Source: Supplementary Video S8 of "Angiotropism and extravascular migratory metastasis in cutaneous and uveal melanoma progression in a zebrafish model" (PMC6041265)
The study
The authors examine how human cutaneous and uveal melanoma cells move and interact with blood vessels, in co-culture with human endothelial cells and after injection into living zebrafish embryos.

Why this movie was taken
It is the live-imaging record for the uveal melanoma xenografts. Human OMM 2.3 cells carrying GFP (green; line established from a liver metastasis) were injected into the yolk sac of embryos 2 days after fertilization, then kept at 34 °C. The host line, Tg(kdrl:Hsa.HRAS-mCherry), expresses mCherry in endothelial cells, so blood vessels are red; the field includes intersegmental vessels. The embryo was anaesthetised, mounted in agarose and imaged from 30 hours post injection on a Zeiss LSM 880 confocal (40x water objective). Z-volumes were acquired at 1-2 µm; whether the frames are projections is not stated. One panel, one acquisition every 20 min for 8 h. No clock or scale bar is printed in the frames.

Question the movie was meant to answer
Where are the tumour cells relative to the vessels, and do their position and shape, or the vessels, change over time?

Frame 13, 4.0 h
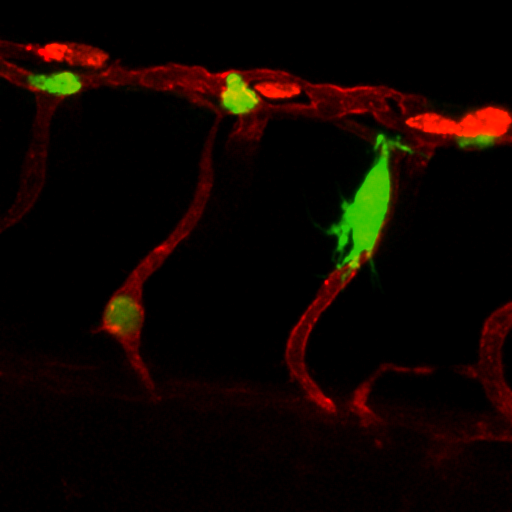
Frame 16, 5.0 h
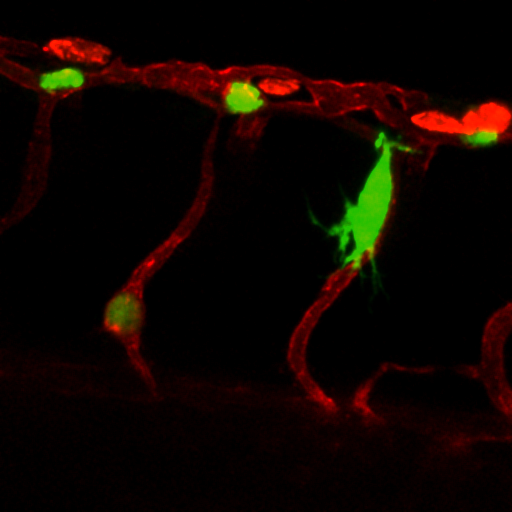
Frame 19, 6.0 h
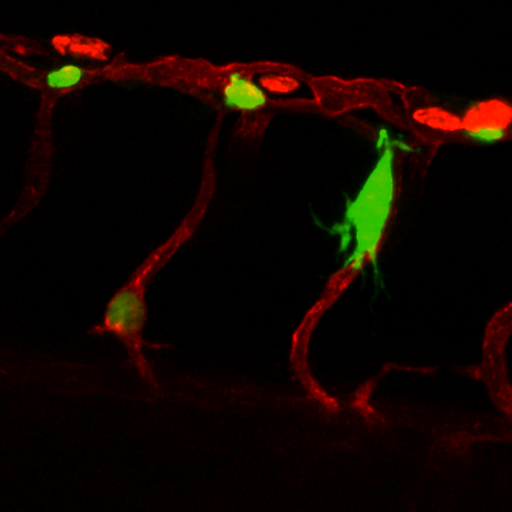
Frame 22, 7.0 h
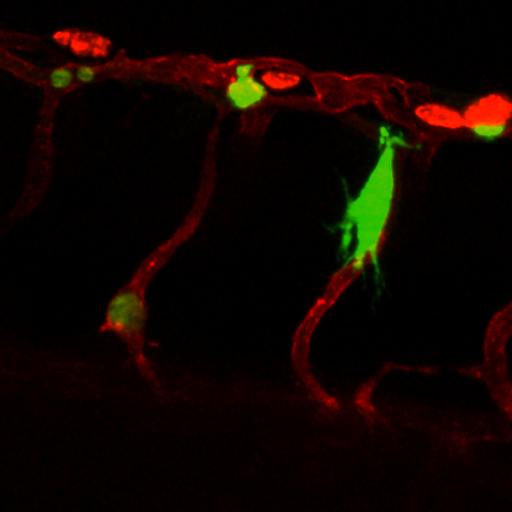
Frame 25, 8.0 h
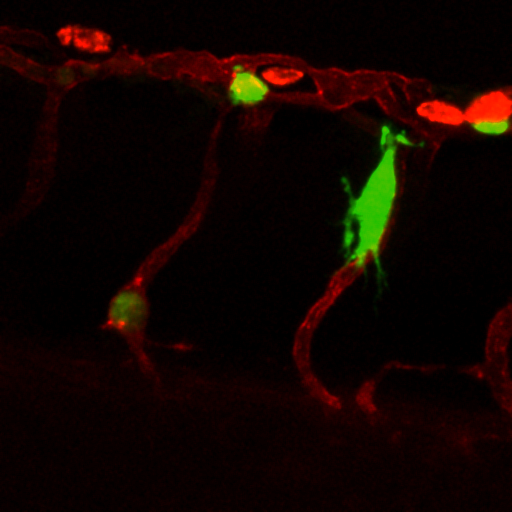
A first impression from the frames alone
Endothelial spur regrows farther and gains a bright tip below the wedged cell. Seen: processes emerge on the vessel at about 5.7-6.0 h, shorten by 7.0 h, then one extends away with a bright thickened tip at 7.7-8.0 h, its greatest reach. Known: flow and VEGF receptor signalling control endothelial remodelling around arrested tumour cells in zebrafish. Inference: the spur may be an early sprout, a filopodium, or part of a response that wraps or bypasses the plug. A lumen is not visible and the movie ends before its fate is clear.

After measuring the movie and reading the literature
Small vessel sprout beside a stuck tumour cell
In one zebrafish embryo, one vessel holding a stuck tumour cell puts out a thin sideways process that grows, shortens and regrows with a bright tip; the source paper already reports this as sprouting, and the movie cannot show that the tumour cell caused it.

What cannot be tested comes first: this is one spur, on one vessel with a wedged cell, in one embryo, with no flow, nuclear or lymphatic marker and no inert plug. Cause is therefore open.

A human uveal melanoma cell sits wedged in a zebrafish intersegmental vessel. The first reader saw a spur leave the endothelium just below it, shorten, then grow farther with a bright tip. This is in the pixels. The right-hand spur is attached from frame 18, red only; its traced tip goes from x=174 at 6.0 h to 161 at 7.0 h and 202 at 8.0 h, with peak brightness rising to 109 over a background near 3. The wedged cell drifts 1.4 px in the last hour while the tip moves 41 px. One correction: a short spur on the left side is present from the first frame, so the vessel was already protrusive.

A stalk can be traced in all eight frames, favouring an endothelial filopodium or early sprout. Against that, a stricter detector loses the stalk in the last frame, and a faint detached streak precedes the spur, so a separate red cell is not excluded. No lumen is visible.

Did the tumour cell cause it? The spur runs horizontally at about the level of the next vessel's bend, and a horizontal branch already joins the fourth vessel nearby, with no tumour cell in view on it. I infer this is the horizontal myoseptum, where venous-derived and lymphatic precursor cells normally move. In Supplementary Image S4A, one of three vessels has a thorn and a fine horizontal filament without holding a tumour cell. Results against this ordinary reading: the longest spur is on the wedged vessel, 32 px against at most 13 and 1 on its two neighbours, and the two S5 vessels that could be measured give at most 3 and 6. I therefore prefer the positional explanation only narrowly. Fading of the lower vessel is no help, because the fourth vessel fades as fast.

The source paper already reports the event: the trapped cell promoted 'the sprouting of new small horizontal vessels', with the cell marked in Fig 6A. It gives no control in the passages read. A later study states that endothelial remodelling around arrested tumour cells does not occur in intersegmental vessels, so that mechanism should not be borrowed. What is left as new is the shortening and regrowth of a single spur. The finding is real, already in print, and its cause unproven.

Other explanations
1. Sprouting promoted by the wedged cell (stretch, blocked flow or tumour factors): about 38%. For: closeness, spurs on both sides, the longest spur on the wedged vessel, the authors' reading. Against: n = 1 vessel, no control; a smaller spur pair on a vessel with no tumour cell in S4A.
2. Independent red cell or debris touching the vessel, including a tip detaching at the end: about 10%. For: streak at frame 17, fragments in frames 1 and 4, spindle-shaped tip, weak stalk at frame 25. Against: traceable stalk in all 8 frames 18-25, same base throughout.
3. Pruning or breakdown below the plug: about 1%. The lower segment fades at -0.16/h (log), but the fourth vessel with no visible tumour cell fades at -0.19/h and the third vessel's lower part at -0.12/h.
4. Drift, focus or display artefact: about 1%. Tip moves 41 px with 1.4 px cell drift.
5. Wrapping or bypass of the plug: not seen. The right spur points away from the cell and no lumen is visible; a later bypass is untested.

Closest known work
Nearest: PMC6041265 (source; passages and figures opened). Same event, reported as sprouting of new small horizontal vessels; left as new is only the extend-shorten-extend course with a bright tip, in one spur.
PMC9042226 (opened, passages): venous-derived cells reach the horizontal myoseptum from about 34 hpf and later migrate along arterial intersegmental vessels, forming the main trunk lymphatics by 5 dpf; same place and overlapping stage, no tumour cell.
PMC8205915 (opened, passages): venous sprouts join intersegmental vessels or form parachordal cells at the myoseptum; no tumour.
PMC8222393 (opened, passages): VEGF-receptor-dependent endothelial remodelling around arrested tumour cells; states remodelling does not occur in intersegmental vessels; luminal wrapping, not an outward spur.
PMC4277486 (opened, passages): endothelial covering of tumour emboli, mostly in the caudal artery.
PMC3135597 (opened, but only the abstract passage returned): sprouts into tumour grafts, not from a vessel with one intravascular cell.

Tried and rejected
Duplicate or spliced frames: none. First automated spur detection over all vessels: swamped by noise, discarded. First reach measurement: threshold too low in early frames, replaced by a check. Boxed detector: finds the known spur in frames 19, 21, 22 and 24 but under-reads frames 18, 20, 23 and 25, and fails on two dim S5 vessels (readings of 30-58 px at the box edge are segmentation errors). Plug-specific fading: not specific. Green bleed-through or tumour protrusion: rejected. Lengths from the printed bar: rejected as improbable.

